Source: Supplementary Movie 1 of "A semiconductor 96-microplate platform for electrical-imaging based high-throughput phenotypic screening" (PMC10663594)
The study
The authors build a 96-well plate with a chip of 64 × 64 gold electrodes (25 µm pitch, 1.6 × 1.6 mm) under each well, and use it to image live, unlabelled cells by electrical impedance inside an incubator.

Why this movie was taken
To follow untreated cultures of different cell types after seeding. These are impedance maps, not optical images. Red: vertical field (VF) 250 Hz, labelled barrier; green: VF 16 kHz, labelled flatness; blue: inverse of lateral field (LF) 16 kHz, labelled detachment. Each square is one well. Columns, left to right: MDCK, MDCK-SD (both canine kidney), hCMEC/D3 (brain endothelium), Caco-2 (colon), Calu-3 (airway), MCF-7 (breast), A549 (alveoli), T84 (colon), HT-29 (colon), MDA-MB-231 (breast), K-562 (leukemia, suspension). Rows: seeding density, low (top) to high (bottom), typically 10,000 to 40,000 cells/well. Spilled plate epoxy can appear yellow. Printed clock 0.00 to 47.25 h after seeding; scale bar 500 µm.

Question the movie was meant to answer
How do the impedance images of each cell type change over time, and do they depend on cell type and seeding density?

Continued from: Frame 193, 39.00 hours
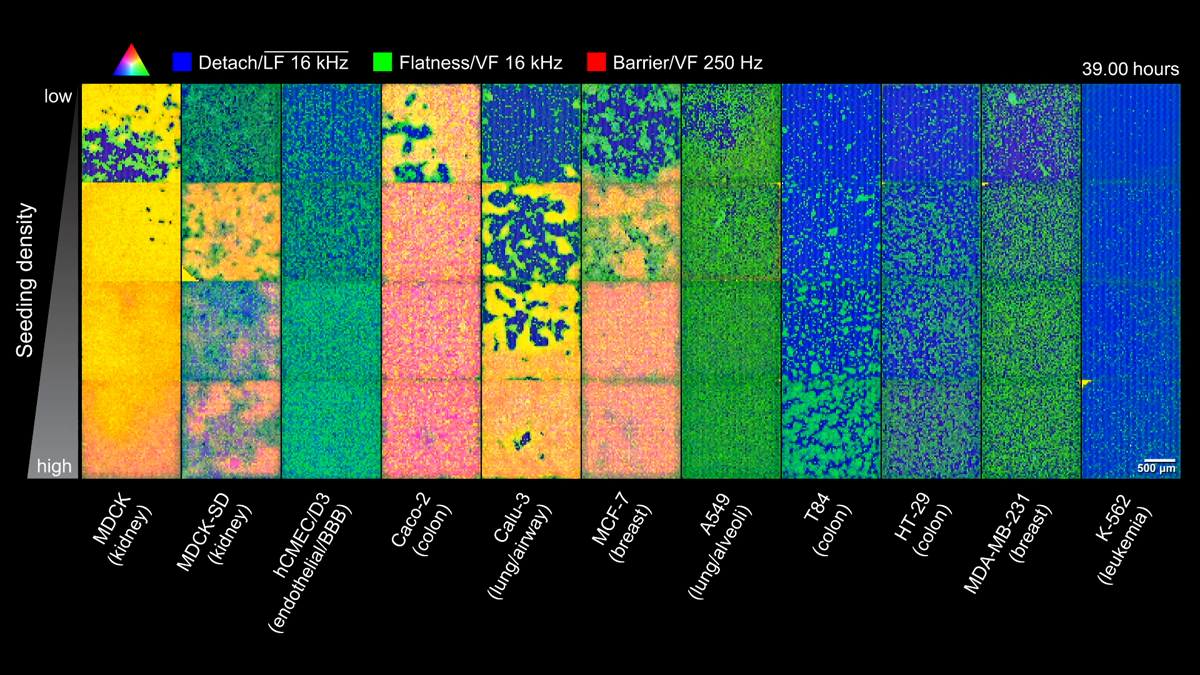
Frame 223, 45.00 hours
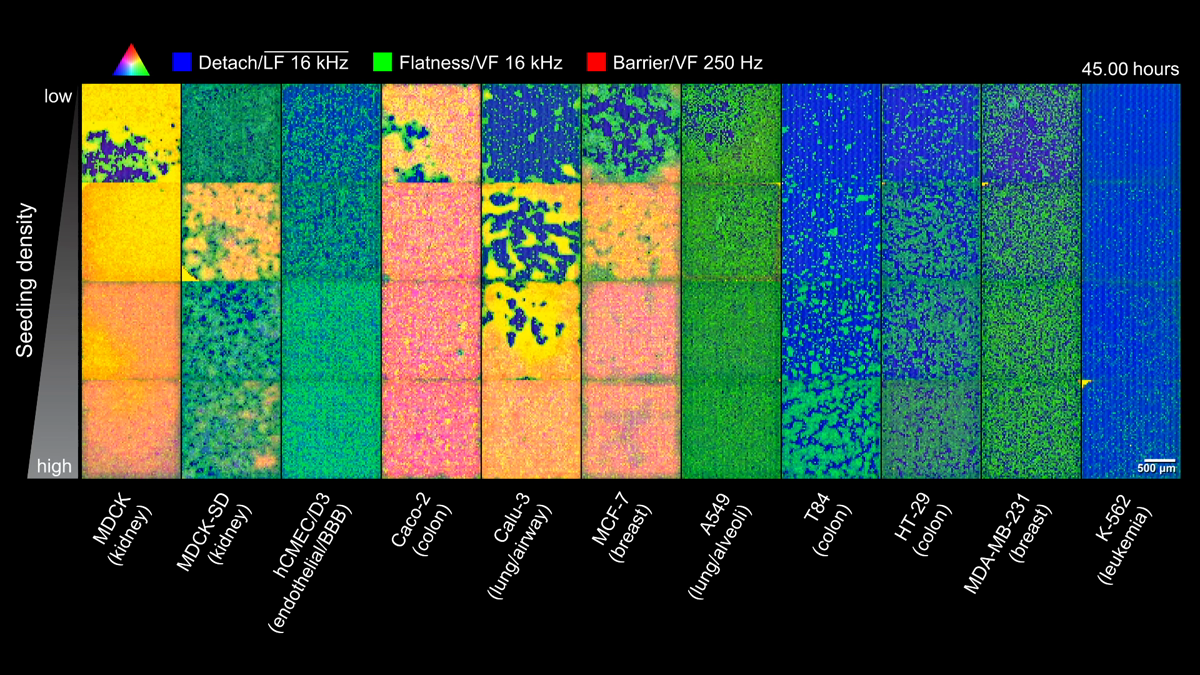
Calu-3 cells now finish closing their densest sheet. The last central hole shrinks steadily from its edges, leaves only a small flat, leaky spot at about 43.5 h, and carries barrier signal by 45 h. Cells therefore probably spread into the gap first and seal once they meet. Gaps in the next well also narrow, but the sparser network closes slowly, since fewer cells must cover more ground.

MDCK-SD cells go the other way: the second-densest well loses nearly all its remaining barrier by about 42 h, the densest keeps only remnants by 45 h, and leaks widen in the second-sparsest. Distinct detachment spots now stand out in the second-densest well, so local lifting, as fluid-filled domes or lost cells, joins the loosening proposed earlier; impedance alone cannot separate these.

MCF-7's second-sparsest well nearly completes its barrier while the faint central leaks in its densest stay open, so reopening is not unique to MDCK-SD. MDCK stays sealed as its loss of relative flatness spreads, consistent with continued packing. HT-29 cells keep filling their wells, covering about 85% of the densest, yet like the other remaining lines they do not seal.

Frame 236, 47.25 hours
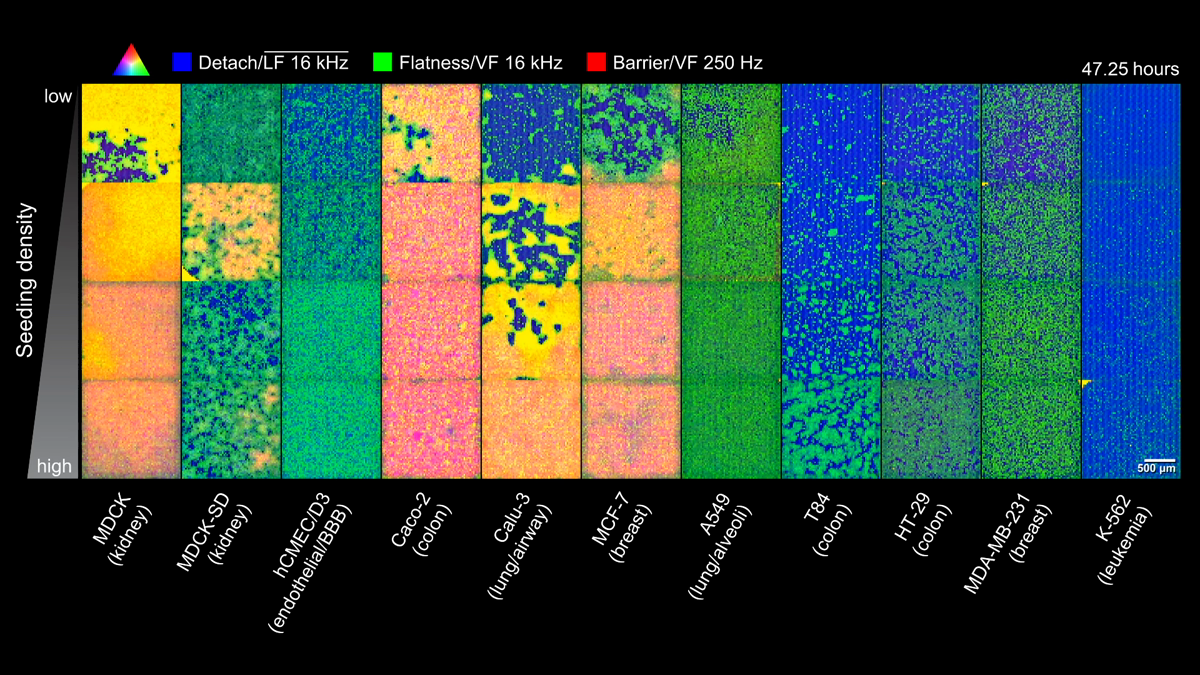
MDCK-SD cells keep loosening in their densest wells while other epithelia consolidate, so the cultures end at different stages rather than one shared endpoint. In the second-densest MDCK-SD well, detachment spots enlarge and begin to join, and their signals now resemble bare electrode in other wells' gaps, which favours lost or fully lifted cells over sealed domes. Similar, sparser spots stand out in the densest, where barrier survives only in remnants along one side. The second-sparsest well keeps much of its barrier around patchy leaks.

MDCK cells are steadier: their barrier holds, apart from weakening along one margin of the densest well. The flatter patch in the second-densest well shrinks, and relative flatness falls farther across the next well, consistent with packing. Calu-3's closed sheet stays sealed and sparser gaps narrow slightly. MCF-7's second-sparsest well closes more small leaks, but central leaks persist in its densest.

T84 remains clustered and unsealed; in other work it exceeds 1,000 Ω·cm² after 3–7 days on permeable supports (PMC10096774), so time or coverage may be limiting. K-562 stays near baseline. Overall, cell type determines whether a barrier forms and how well it lasts to 47 h, and density largely sets when.

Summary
Adherent cells build a barrier in steps: they grip and flatten, meet their neighbours, then narrow the leak paths between and beneath them. At 0 h almost every well reads as detached. Spreading begins by 1.5 h, fastest in hCMEC/D3. MDCK seals first, in patches by 5.25 h, and most of its denser wells are sealed by 14.25 h. Caco-2 seals within islands from about 6.75 h, and these fuse by 12–14 h in denser wells. MDCK-SD covers its densest well by 9.75 h but seals it mainly at 15–26 h; its two densest wells then loosen from about 32 h until few barrier remnants are left. MCF-7 seals its densest well by 26.25 h, with faint central leaks from about 33 h. Calu-3 seals thick clusters and closes its densest sheet by 45 h. hCMEC/D3, A549, T84, HT-29 and MDA-MB-231 attach without clear sealing, even where A549 and HT-29 nearly cover the surface, and K-562 stays near baseline. Tight junctions probably drive the sealing, but tighter basal adhesion would also raise the 250 Hz signal.

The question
The movie answers clearly that the impedance images change with time and differ by cell type, and partly how density acts. At 0 h the wells look broadly alike. By 9.75 h MDCK and Caco-2 carry barrier signal while the others do not, and by 20.25 h MDCK-SD, Calu-3 and MCF-7 have joined them. In barrier-forming lines, denser wells generally cover and seal earlier (9.75 and 20.25 h). Loosening does not follow density simply: the second-densest MDCK-SD well loses half its barrier area by about 37.5 h, the densest by about 40.5 h, and the second-sparsest keeps most of it. The two densest MDCK wells also close almost together. Each condition appears as one well, uneven seeding is possible, and no optical image confirms the cell states.

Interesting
1. MDCK-SD loses completed barriers, and the second-densest well fails before the densest although it sealed about 10 h later. Junctions may loosen, fluid may lift the sheet into domes, or cells may be lost; late spots resemble bare electrode, which favours loss or full lifting there. The loss is clear but its cause uncertain. Untreated MDCK wells in a companion movie also weaken between about 46 and 72 h, so MDCK may only be slower. Simultaneous phase imaging, ZO-1 staining and ouabain to block pumping would separate junction failure, doming and cell loss.

2. Caco-2 islands seal in their interiors while rims stay flat and leaky (20.25 h), and Calu-3 seals clusters beside bare gaps. Local packing may promote junction maturation. I am moderately confident, because rim current also escapes more easily. Micropatterned islands of set size, with junction staining and a current model, would test this.

3. Sealed MDCK sheets lose relative flatness, with denser wells largely shifted by 47.25 h and sparser ones following. Caco-2, MCF-7 and Calu-3 show similar shifts. Cells may pack and grow taller, a shared late maturation step. In the companion movie untreated MDCK wells shift too, while wells given 10 µM vinblastine or 1 µM anisomycin hardly do; that fits a need for growth, but alisertib-treated wells shift normally and these drugs act widely. The shift is clear, but height is a guess: confocal height measurements, with and without a proliferation block, would test it.

